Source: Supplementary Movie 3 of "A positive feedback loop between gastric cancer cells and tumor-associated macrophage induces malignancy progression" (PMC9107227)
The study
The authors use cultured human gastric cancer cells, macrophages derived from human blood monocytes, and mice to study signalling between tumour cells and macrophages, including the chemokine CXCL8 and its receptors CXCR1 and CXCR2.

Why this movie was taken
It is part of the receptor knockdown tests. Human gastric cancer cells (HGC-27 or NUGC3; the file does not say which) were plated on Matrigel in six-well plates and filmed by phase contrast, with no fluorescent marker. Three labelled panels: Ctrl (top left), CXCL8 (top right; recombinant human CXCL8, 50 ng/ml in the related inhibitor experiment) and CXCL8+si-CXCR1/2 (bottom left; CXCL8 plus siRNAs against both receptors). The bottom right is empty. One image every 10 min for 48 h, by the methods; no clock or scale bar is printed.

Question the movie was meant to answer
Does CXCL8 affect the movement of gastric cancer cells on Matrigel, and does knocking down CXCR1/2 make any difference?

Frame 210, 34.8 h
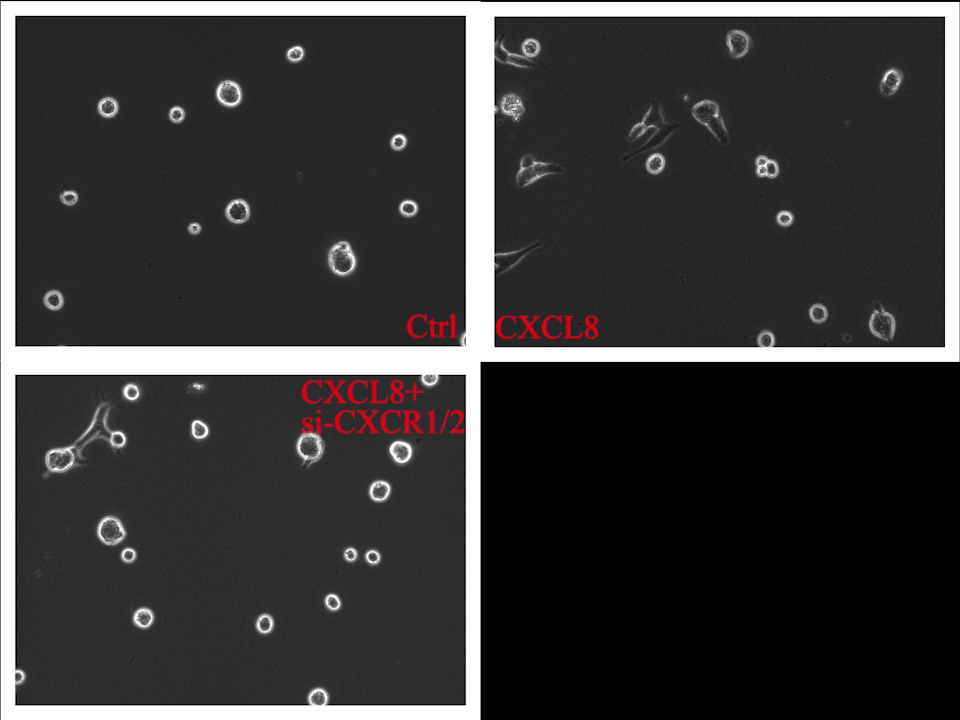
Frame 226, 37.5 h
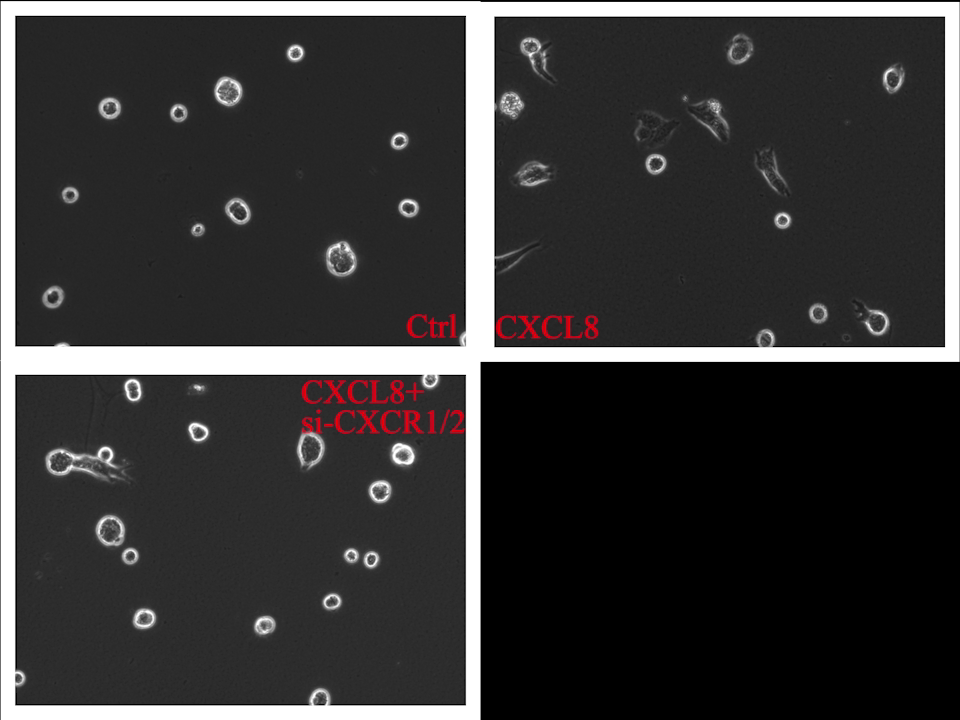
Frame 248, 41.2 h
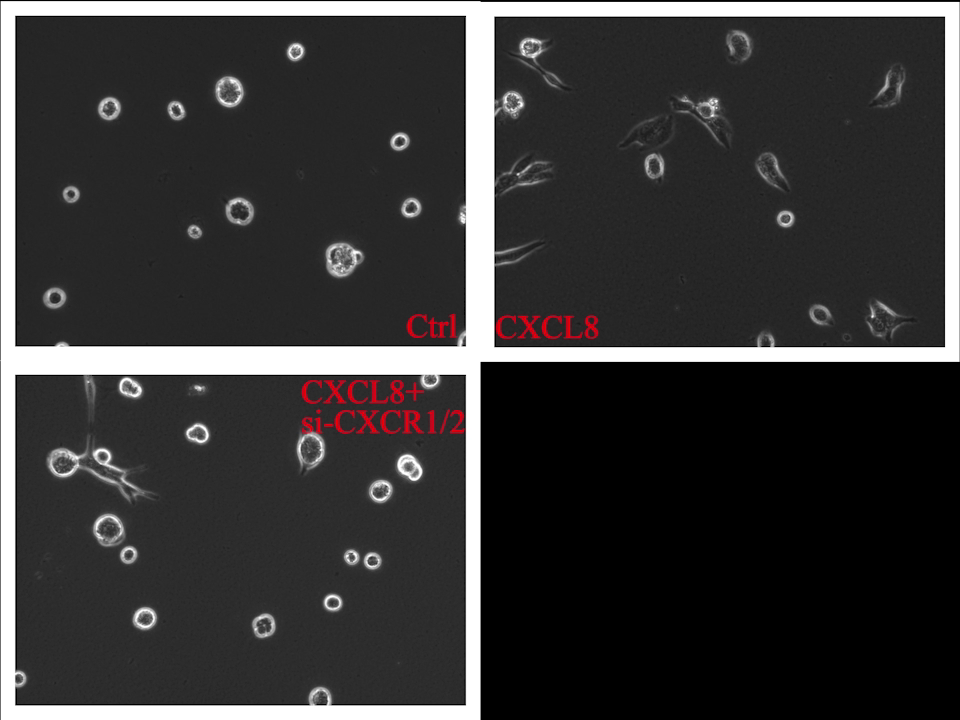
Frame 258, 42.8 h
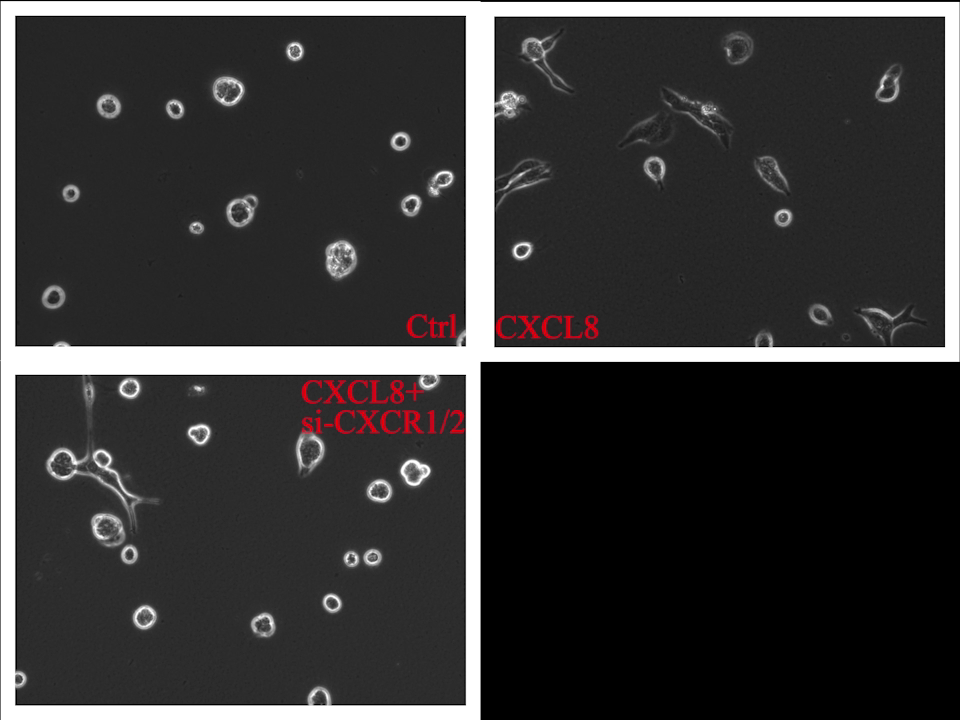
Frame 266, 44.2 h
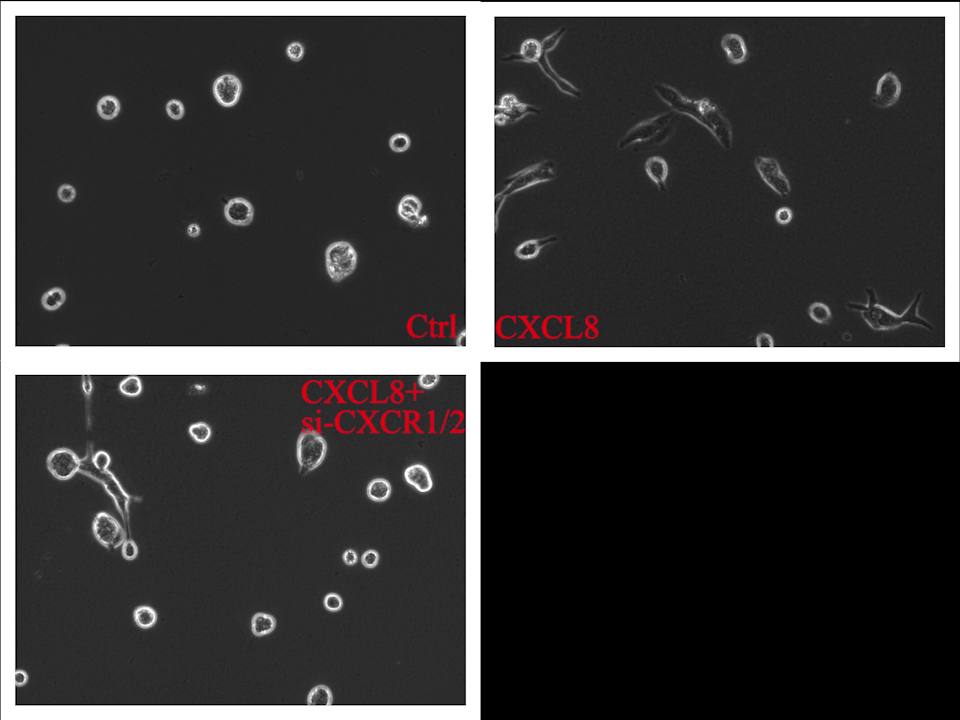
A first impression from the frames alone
A second cell process enters along the line left by the branched group's retracted arm. Seen: around 33-35 h the branched group has an arm pointing back toward the upper field edge. The group pulls away, and by 37-38 h only faint vertical lines remain there. By 41-42.5 h a clear process runs down nearly the same line to the group, and a small bright eye-like body sits on it near the edge to 48 h. Inference: the first cells may have left a track (retraction fibres, deposited matrix, proteolysed or aligned gel) that guides a follower. Alternatively, the lines were always a thin tether to an off-field cell that thickened as tension rose. Established: leader-made tracks and strain-aligned matrix can guide followers in other systems. If true here, it would be a motility route that still works under receptor siRNA.

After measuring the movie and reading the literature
New cell arm retraces a withdrawn arm's strand
In one event, a group of gastric cancer cells pulled in an arm and left a thin strand, and about three hours later an arm from outside the picture and a stub from the group grew towards each other along that strand and joined; whether the strand guided them is untested.

The limits come first. This is one event, its upper cell is out of view, and no test of guidance was possible. In the six movies I found two cases where a strand between parting cells was followed by a new bridge: one retraced the strand (this one) and one did not.

A branched group of cancer cells in the receptor-knockdown panel first touches the upper field edge with one arm, then draws it in. The ground is featureless beforehand. Afterwards thin dark lines lie where the arm's edges had been, by eye, with a branch to a round neighbour; the left line appears to run unbroken to the group. Its contrast, 2.2-3.5 grey levels, exceeds all of 24 searches in other background, 0.57-0.96.

About three hours after the arm withdrew, a bright process enters from the edge and descends. The first reader missed the other half: a stub grows up from the group at the same time. The fronts close a gap and meet near 41.4 h. The process lies 0-2.6 pixels from the line's latest position, with drift of at most 0.6 pixel in sampled frames. The match is looser against the line's earlier position, up to 3.6 pixels, and the joined bridge later moves up to about 6 pixels away. Retracing is therefore seen; guidance is not.

Two of the three lines slide by 5 and 13 pixels while the blind right-hand line stays put. That favours a strand under tension over a fixed scar, although a pulled gel might also move. I favour a membrane retraction fibre along which both ends regrew (0.45), over a deposited track or crease (0.22), coincidence along the shortest path (0.20) and a tether that merely thickened (0.12). Phase contrast cannot settle the material.

Evidence against a general rule: in Additional file 9 the new bridge runs beside a surviving strand, and in Additional file 8 cells bridge without any trail.

Nothing ties this to the receptors: one event, and knockdown left about a third of the mRNA. The source figure for this experiment, Supplementary Fig. 2, and the passages read report distances and centred tracks, not trails.

The nearest work opened shows breast cancer cells following membrane tracks left by fibroblasts; epithelial and Caco2 cells respond to earlier footprints. What remains new is one example in gastric cancer cells with two-ended regrowth. A membrane dye with labelled laminin, a wider field, and cutting the strand before regrowth would decide.

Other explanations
A. Deposited track or gel crease guiding a separate follower (0.22). For: by eye both arm edges are outlined, and the right line is stationary. Against: two of three lines move, and growth also comes from the group. B. Coincidence: two ends attract each other across a short gap and the line lies on the nearly shortest path (0.20, raised from my first estimate). For: n = 1; in Additional file 9 a bridge formed beside a strand, and in Additional file 8 one formed with no trail. Against: overlap of 0-2.6 px at 5 heights. C. A continuous live tether that merely thickens, with no follower (0.12). For: the line looks unbroken throughout. Against: two bright fronts advance and close a gap instead of even thickening. D. Drift, splice or display artefact (0.01). Against: drift at most 0.6 px in sampled frames, blank ground before, gradual development.

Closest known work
Nearest paper opened: PMC10431708 (passages). Fibroblasts leave membrane tracks from retraction fibres; MDA-MB-231 cells prefer to adhere to them and migrate along them. Same: cancer cells using strands left by earlier cells. Differs: fibroblast tracks on glass, with the leader removed; here gastric cancer cells on Matrigel, growth from both ends and rejoining. PMC8257581 (opened, passages): MDCK, Caco2 and RPE1 cells interact with long-lived footprints that determine their future path; no visible strand or bridge in the passages read. Abstract openings only: PMC7614879 (retraction fibres as memory of interphase shape), PMC13237313 (nanotubes forming by cell dislodgement), PMC9786993 (migrasomes on retraction fibres). Left as new: one unlabelled instance in gastric cancer cells, with two-ended regrowth.

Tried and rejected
Unconstrained per-row minimum hopped between left and right lines; replaced by a connected-path trace checked against empty background. The path trace for f233-235 jumped to the right line (x=82-89) and was discarded; the fixed-window measure gives x=75. The right-line reading at f212 and the line readings from f242 are contaminated by bright cells. The tip series fails from f250, when the threshold merges the two ends. Row minima and maxima for Additional file 9 were mostly captured by the panel border, so that counter-case rests on the pictures. No null for direction or collinearity was run. Match between dark lines and the arm's former edges was judged by eye, not measured. Seven literature searches and one narrower did not return the same two-ended event.

